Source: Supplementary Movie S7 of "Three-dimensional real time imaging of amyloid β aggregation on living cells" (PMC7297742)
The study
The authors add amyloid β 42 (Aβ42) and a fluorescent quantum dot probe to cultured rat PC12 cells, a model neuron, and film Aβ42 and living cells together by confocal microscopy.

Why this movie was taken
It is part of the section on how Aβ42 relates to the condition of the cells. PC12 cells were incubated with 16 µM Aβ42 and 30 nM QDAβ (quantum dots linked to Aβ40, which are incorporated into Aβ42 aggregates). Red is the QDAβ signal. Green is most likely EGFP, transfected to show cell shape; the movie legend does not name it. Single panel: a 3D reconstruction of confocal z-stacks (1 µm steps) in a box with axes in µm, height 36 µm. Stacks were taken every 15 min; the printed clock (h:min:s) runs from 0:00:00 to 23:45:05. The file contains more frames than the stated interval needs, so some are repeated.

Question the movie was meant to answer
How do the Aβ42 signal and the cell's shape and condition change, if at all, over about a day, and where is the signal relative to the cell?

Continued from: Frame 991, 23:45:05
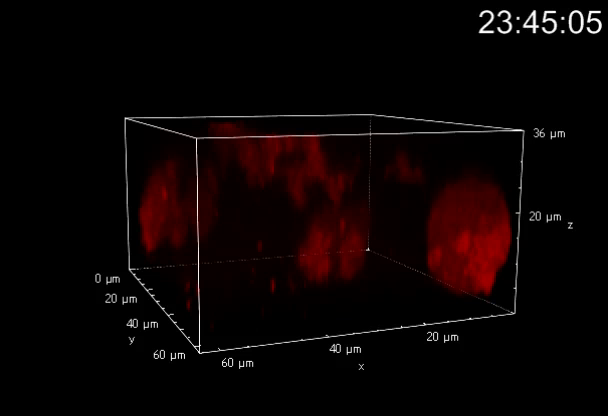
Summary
Aβ42 passes from soluble peptide into aggregates, and QDAβ reports where these collect. At 0:00 QDAβ was mostly diffuse, with one deposit on the second PC12 cell; the haze fell by more than a third by 3:15. That cell's deposits came and went at first, then grew from about 6:00 and largely levelled off after 9:15. The central cell rounded up by 3:15, resumed probing the floor, and carried QDAβ streaks by 6:30. While the cells lived, their deposits moved over them, probably carried mainly by cell turning. The central cell blebbed at 9:30, probably in apoptosis; one lobe swelled, and all its cytoplasmic label vanished between 11:30 and 11:45, as expected of lysis. The second cell's label brightened about eightfold from 8:15 to 14:15, through rising expression or a labelled neighbour moving into its place, while its QDAβ stayed spread over the body. It blebbed by 15:30–15:45 and lost its label by 18:15. QDAβ stayed on both cell bodies, while blebs remained nearly free of it. Afterwards the corpses were inert, and a hanging aggregate network, mobile until about 20:15, became nearly stationary by 23:45.

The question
The movie answers this partly. It shows clearly that QDAβ became concentrated on cell bodies rather than spreading evenly, and that both cells blebbed and lost their label within a day (0:00:00, 11:59:58, 15:44:56, 18:14:54). QDAβ persisted on the remnants to 23:45:05, with further aggregate hanging above the floor. Location is less certain: streaks and patches suggest the cell surface, but this single projected view cannot separate surface from internal signal. Cause is unresolved. The authors' legend presents the movie as death of an Aβ42-aggregated cell, and the same group reports that this approach followed PC12 cells from Aβ aggregation to apoptosis (PMC8685982). Accumulation preceded both deaths here, yet the more heavily loaded cell died later. In the paper's companion movie (S5), a PC12 cell given the same Aβ42 dose and imaged at the same interval rounded up and gained QDAβ late but kept its label for nearly 25 hours, so neither this dose nor this imaging schedule kills every cell within a day. There are only two cells here and no untreated control, and oligomers, imaging stress or poor health could contribute.

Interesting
Blebs carried almost no QDAβ while the parent bodies kept theirs (9:30–10:45, 15:45–17:45). Bound Aβ42 may be tethered to the cortex or too rigid to flow into new blebs. The pattern is fairly secure, the mechanism a guess. Test with membrane and actin markers, inducing blebs before and after adding Aβ42.

Deposits moved over living cells but nearly stopped after death. On the second cell, separate deposits moved the same way together, down by 14:15 and back up by 15:00, which points to rocking of the whole cell more than to cortical flow gathering Aβ42 as in capping. I am moderately confident that movement needs a living cell. Test with blebbistatin and a fixed nuclear or membrane landmark.

Both cells lost their label just over two to two and a half hours after blebbing, despite a six-hour difference in onset. Load may affect when death starts more than how it proceeds. In other work neuronal cell lines can recover from blebbing once the stressor is removed (PMC10329692), so label loss is the firmer sign of death. Confidence is low with two cells, and the second loss could involve detection failure. Test with caspase and membrane-permeability dyes in many cells, including untreated and QDAβ-only controls.

